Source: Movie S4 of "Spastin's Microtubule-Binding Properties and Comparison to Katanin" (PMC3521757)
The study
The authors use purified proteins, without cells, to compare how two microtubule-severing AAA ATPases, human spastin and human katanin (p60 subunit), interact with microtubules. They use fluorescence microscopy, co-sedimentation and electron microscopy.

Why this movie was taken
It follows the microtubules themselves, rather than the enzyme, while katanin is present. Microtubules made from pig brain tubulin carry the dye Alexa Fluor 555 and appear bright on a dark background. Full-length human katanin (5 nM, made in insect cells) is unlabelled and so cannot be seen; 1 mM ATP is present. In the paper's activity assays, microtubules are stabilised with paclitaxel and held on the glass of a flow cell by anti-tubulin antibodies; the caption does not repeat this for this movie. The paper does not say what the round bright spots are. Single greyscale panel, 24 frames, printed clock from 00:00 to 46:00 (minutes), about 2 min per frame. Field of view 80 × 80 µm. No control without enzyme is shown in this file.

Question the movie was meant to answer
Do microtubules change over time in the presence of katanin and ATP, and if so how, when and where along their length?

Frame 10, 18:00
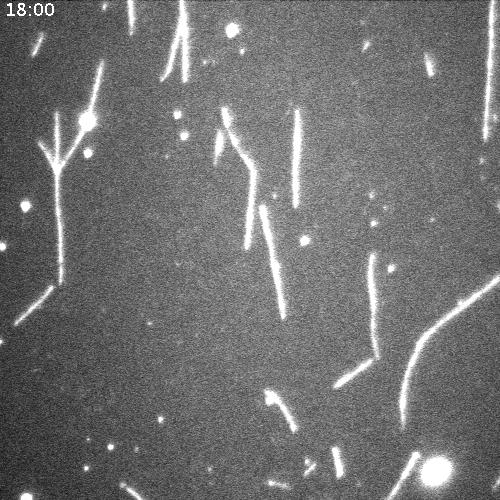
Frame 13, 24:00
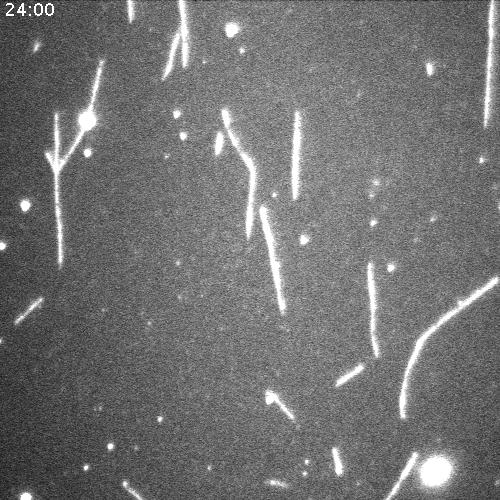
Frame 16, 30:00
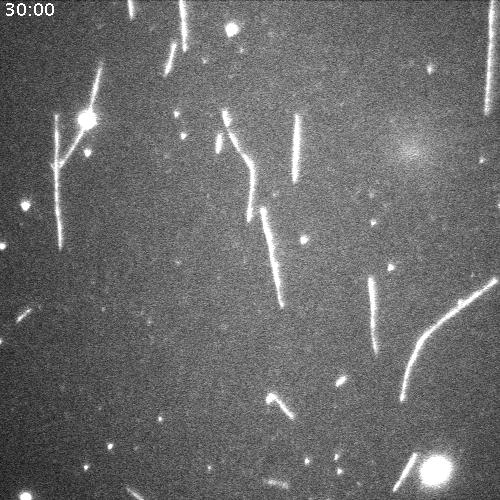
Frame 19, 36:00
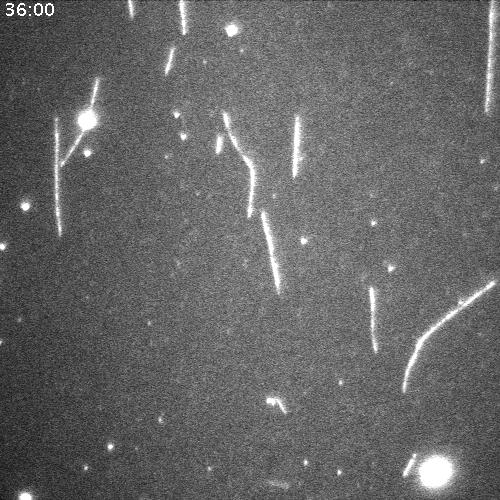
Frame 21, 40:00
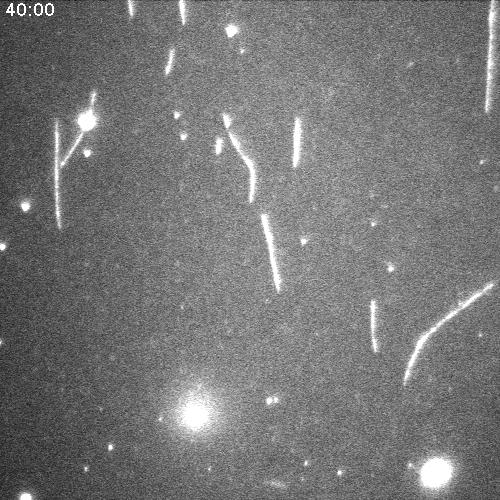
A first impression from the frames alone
A curved tail snaps straight, then its tip stops losing tubulin for about 8-10 min. From 00:00 to 20:00 this filament shortens steadily at its lower end. Between 20:00 and 22:00 the curved tail becomes a thinner, straight tail, with the tip displaced sideways by very roughly 0.5-1 µm relative to its earlier path. The tip then stays almost fixed from 22:00 to about 30:00, before shrinking into the head by 40:00. The notes do not mention this. One guess is that a bent, strained lattice loses end dimers more readily, and that releasing an anchor relieved the strain and paused loss. A plainer guess is two overlapping filaments: the curved member was consumed and left a thinner, more stable straight one.

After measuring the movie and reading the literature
A shrinking microtubule's tail swings, pauses, swings back
While shortening from its end in the presence of katanin, one microtubule's curved tail swung sideways and straightened, almost stopped shortening for about 8 minutes, then swung back to its old line and resumed; changing attachments explain the swings most simply, and nothing shows that relief of bending strain caused the pause.

Microtubules in this movie shorten from their ends over 46 minutes. The first reader picked one hooked filament whose curved tail seemed to straighten and then stop shortening. The pixels bear this out for that one filament, and show a second event that changes its meaning.

Between 20:00 and 22:00 the tail pivots about a fixed base; its far part moves sideways by 0.3-0.56 µm and becomes straight. Fixed spots move about 0.3 pixel or less, and the only focus jump is earlier. Tip loss falls from about 0.25 to 0.03-0.04 µm/min from 22:00 to 30:00, whichever of five tip definitions is used.

What was missed is the return. Between 30:00 and 32:00 the tail swings back onto its original line, and loss resumes at 0.31 µm/min. In the same step the slowly shrinking upper arm of the head disappears.

The return argues against both first-stage guesses. If straightening protected the lattice, the nearly straight tail after 32:00 should also have been protected, but it shortened at full speed. If a curved filament had been consumed, its line should not be occupied again. A hidden equal partner is also unsupported: the old-line signal during the pause (0.0-0.47) lies within what one line gives (0.0-0.79) and below real pairs (0.8-1.34). Clipping blocks the intensity test, and a bundle moving as one is possible.

Changing attachments explain the swings most simply: the method holds microtubules on antibody-coated glass, and this filament meets others. That is inference. Whether an attachment caused the pause is less certain, and three measurements count against it. Three of ten other ends have similarly slow stretches without a matching swing. None of six other side steps of a pixel or more was followed by a pause, though most of those are tips leaving crossings or spots. The place where the tip was held shows no residue. For it, there is only the bracketing of one pause by two swings.

The source paper cites the movie only for katanin's depolymerising activity; the figures opened (3, 7, 9, S2, S5) do not plot it. The two other movies viewed are too short to test it. Katanin-driven end loss is established (PMC6618852), and surface clamping is known to slow shrinkage, with release restoring it (PMC3921467). The event is real but single, and probably ordinary behaviour of a surface assay. It would matter only if tip contacts were seen directly, repeatedly, and with a no-enzyme control.

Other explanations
1. Strain relief (about 5%). Against: after 32:00 the exposed tail is again nearly straight (slope -0.02, small curvature) yet loses 0.31 µm/min, though it stays bent at its base in the head; straight filaments keep shortening (0.25-0.46 µm/min) and the long curved one is the slowest of the ten others, 0.21 µm/min (only one such curve). For: timing of the first swing.

2. Two overlapping filaments, curved one consumed first (about 15%). For: straight tail roughly collinear with the head's upper arm (inference from a check coordinates), which disappears when the tail reverts. Against: the old line is occupied again at frame 17. Improved two-position test: old-line fraction 0.0-0.47 in frames 12-16, inside the single-line null (0.0-0.79) and below synthetic equal pairs (0.8-1.34). A weak hidden member, or a bundle moving as one, is not excluded.

3. Pause unrelated to the swings (about 45%). For: right-edge filament (windows starting at frames 16-18), diag205 (20) and curved right filament (2, 3) are also slow; 0 of 6 other side steps led to a pause. Against: the bracketing by both swings here.

4. Drift, focus or tracking artefact (under 3%): checks.

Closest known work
Nearest: PMC6618852 (opened). Same: katanin shortens paclitaxel-stabilised microtubules from their ends, mean 2.2 nm/s at 250 nM against 0.24 nm/s without, with broad rate distributions. Differs: in the parts read no swing-linked pause is described. Here 0.25-0.31 µm/min is about 4-5 nm/s.

PMC3921467 (opened at matching passages). Same: attachment slows and release restores end loss (rigor kinesin, about 60-fold, 2.68 nm/s); antibody clamping is discussed. Differs: clamp along the whole filament, no katanin or paclitaxel.

PMC3521757 (opened): the source.

What is left as new: one filament in which a reversible tail swing brackets a pause; cause unproven.

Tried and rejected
First drift estimate used wrong spot coordinates, replaced. One script printed nothing, rewritten. Half-intensity test rejected: clipped pixels. First two-position test (0.11-0.43) recovered its synthetic pair at the wrong spacing and had no null; replaced by a check, which has a null and positives. Search for residue at the held tip was negative. diag275, diagL and d245 plateaus at crossings or fixed spots, and the hooktail window at frame 2, were not counted as pauses. Searches for curvature-dependent end loss and pauses or roadblocks found no paper describing this event; that does not prove absence.

